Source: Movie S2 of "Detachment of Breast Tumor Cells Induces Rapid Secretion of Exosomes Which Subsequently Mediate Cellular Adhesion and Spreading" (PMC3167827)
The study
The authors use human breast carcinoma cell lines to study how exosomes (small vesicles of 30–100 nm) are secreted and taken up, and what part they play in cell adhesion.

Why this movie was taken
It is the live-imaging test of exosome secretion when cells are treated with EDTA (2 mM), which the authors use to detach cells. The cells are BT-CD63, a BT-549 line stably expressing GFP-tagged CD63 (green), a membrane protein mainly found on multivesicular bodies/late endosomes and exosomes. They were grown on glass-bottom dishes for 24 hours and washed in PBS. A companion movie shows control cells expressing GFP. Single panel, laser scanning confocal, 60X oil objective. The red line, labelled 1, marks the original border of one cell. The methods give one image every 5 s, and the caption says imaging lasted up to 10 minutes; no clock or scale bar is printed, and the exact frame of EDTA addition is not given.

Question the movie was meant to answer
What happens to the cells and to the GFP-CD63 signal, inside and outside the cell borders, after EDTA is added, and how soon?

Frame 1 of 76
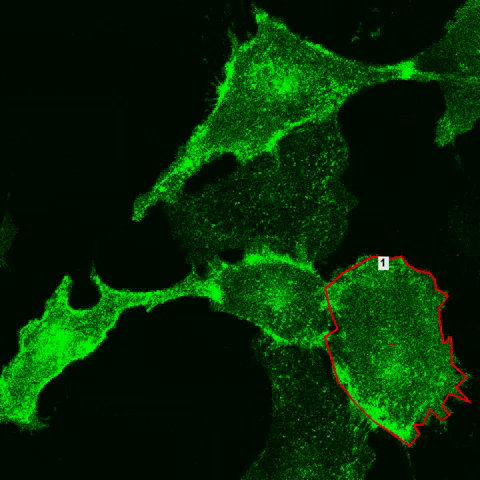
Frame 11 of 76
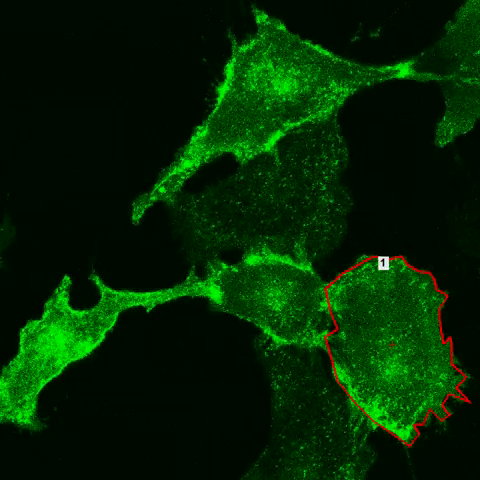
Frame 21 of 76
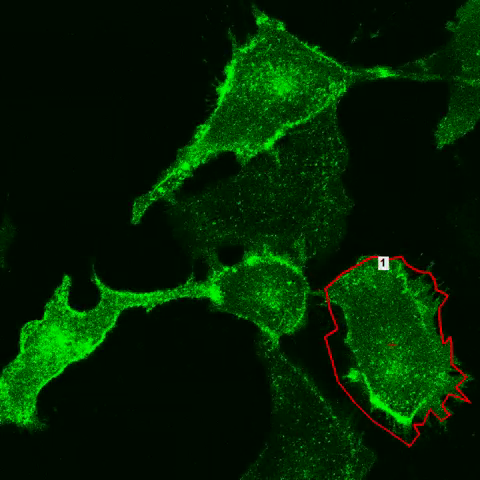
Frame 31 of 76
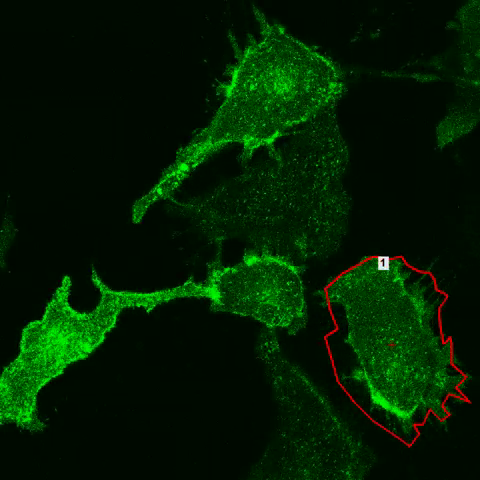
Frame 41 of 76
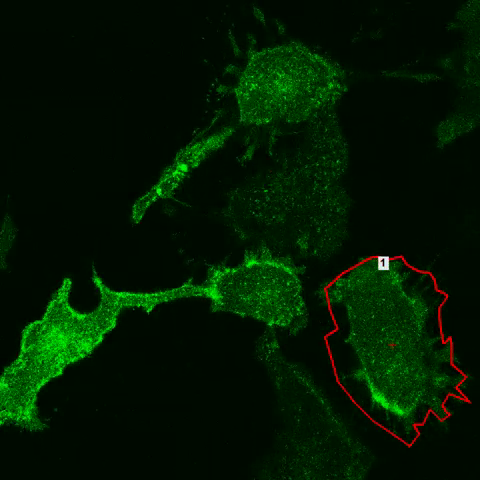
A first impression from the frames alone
A CD63-bearing spur of the middle cell is left as an isolated patch within the dim neighbour's footprint. Seen: from frame 1 the middle cell has a broad CD63-positive spur overlapping the lower part of the dim cell. At about frames 24-31 the spur loses its visible link to the middle cell. A small patch brighter than the surrounding dim cell remains at nearly the same spot to frame 76. A speckled stalk also stays at the apex of the lower dim cell where the middle cell's corner had joined it. Inference: a breaking contact may leave donor membrane on or under a neighbour, a route for moving CD63 between cells that needs no exosome. The simpler alternative is a spur footprint glued to the glass under the dim cell. Because the dim cell's border hardly moves there, the movie cannot separate the two. The spurs of the upper cell favour the glass explanation at their own site, since they stay put while the dim cell withdraws past them.

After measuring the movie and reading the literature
One severed cell tip drifts with its neighbour
In one contact in one movie, a bright spur tip lost its visible link to a retracting breast cancer cell and then drifted about half a micrometre with the neighbouring cell rather than staying fixed like remnants on the glass; whose membrane it is remains untested.

First, what is missing. The claim needs a second colour, z-sections and repeats, and none exists here. It rests on one contact of two proposed, in one movie.

When EDTA makes these cells pull in, much of what they leave behind stays fixed on the glass. One remnant seems to differ: a spur tip of the middle cell that lies over a dimmer neighbour. The spur is there from frame 1. As the middle cell retracts the bridge fades, from 98 grey levels at frame 1 to 25 at frame 40 and 12.5 at frame 76, against 10 on open glass. The visible break is nearer frames 35-50 than the reported 24-31. A patch about 2.6 µm wide remains, brighter than any other window sampled in the dim cell late in the movie. The second site fails: it is the lower dim cell's own corner and still has signal leading to the middle cell at the end.

The first reader thought the patch stayed put, so that glass could not be told from neighbour. It moves slightly. After the link is faint it shifts +1.5,-1.5 px, about half a micrometre, away from the middle cell. None of 27 glass deposits moves as far in that direction. Eight of 14 well-matched windows of the dim cell do, chiefly those beside the patch. Copies of the patch held still but allowed to change shape reach that drift in 2 of 70 trials.

Several measurements count against this. The patch changes shape and matches itself poorly late on; among synthetic copies with similar match quality, 2 of 17 drift as far, so the evidence against glass is moderate. Six of 14 well-matched dim-cell windows do not move that far along the patch's direction. One unreshaped copy drifted 2.1 px, and two deposits drifted 1.8 and 2.5 px under chained tracking.

Most important, moving with the dim cell does not show that the membrane came from the middle cell. Both carry the same label, and a thick margin of the dim cell itself would move the same way. I put a middle-cell fragment carried by the neighbour at about 40%, the dim cell's own structure at 30%, a dragged or reshaping footprint at 15% and an out-of-slice link at 12% (inference).

The paper reads green signal outside cells as exosomes, does not discuss this contact, and leaves the site unmarked in Fig 2B. The nearest opened paper is VE-cadherin trans-endocytosis between like cells. What would be new is a severed CD63-bearing tip under EDTA. Two-colour co-culture with z-stacks, then lifting the recipient cell, would decide.

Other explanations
1) The patch is the dim cell's OWN thick margin, fold or CD63-rich contact zone (~30%). For: same label in both cells; co-movement is what it predicts; the spur base also shifted with the dim cell f22-34 (+1.5,-1.5). Against: brighter than any other sampled window of the dim cell in f25-76 and continuous with the bright rim of the middle cell at frame 1. The movie cannot exclude it.
2) Footprint on the glass under the dim cell (~15%). For: the upper cell leaves many remnants; reshaping alone matched the patch's drift in 2 of 17 like-quality synthetic cases; a loosely held footprint could be dragged. Against: 0 of 27 real deposits moved as far; un-reshaped copies gave +0.4±0.7 px in x and 0.0±0.4 in y.
3) A link to the middle cell persists outside the slice (~12%). For: single plane, cell rounding up. Against: gap 12.5 against 10 on glass; motion away from the middle cell.
4) Exosomes captured there (<3%): the patch is the existing spur tip.
5) Drift or display artefact (<2%): fixed references.

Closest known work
Nearest, PMC3946293 (opened, passages): VE-cadherin trans-endocytosis, in which a junction protein and cytoplasm of one cell enter the adjacent like cell, shown with two colours and live imaging. Same: contact-dependent exchange between like adherent cells. Differs: endothelial/COS7 cells, internalised vesicles, Rac1- and actomyosin-dependent; no EDTA break, no CD63. Left as new, if the reading holds: a micrometre-scale CD63-bearing spur tip severed during EDTA retraction and carried by a like carcinoma cell (n=1).
PMC4931680 (opened, passages): Pgp-EGFP passes between adherent brain endothelial cells by contact and vesicles; cites earlier tumour-cell transfer. No detachment.
PMC7956485 (opened, passages): trogocytosis review, includes ovarian cancer cells taking stromal-cell membrane patches.
PMC12294004 (opened, passages): contact-dependent trafficking in tumours, general.
PMC12309551 (opened, passages): CD63-positive footprints of fixed glioma cells; supports the glass rival.
PMC11967428 (abstract only): breast cancer cells acquire T-cell proteins.
PMC9950420, PMC11473597 (abstracts only): migrasomes on retraction fibres.
No match in 10 searches of open papers' titles and abstracts, which is not proof of absence.

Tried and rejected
Fixed-window intensity centroid: larger drift (5-7 px), biased by the dim cell's receding left side; replaced. Threshold edge of the dim cell: unstable. First glass comparison used only deposits matching >=0.85, a cut the patch itself fails; redone with all 27 deposits and a reshaping null, which weakened the result to 2 of 17 at like match quality. First dim-cell comparison used windows picked by hand; redone on a grid of 30, only 14 well matched. Back-tracking the spur before f22: unreliable. Second site rejected. Movie S1 has no usable membrane signal.

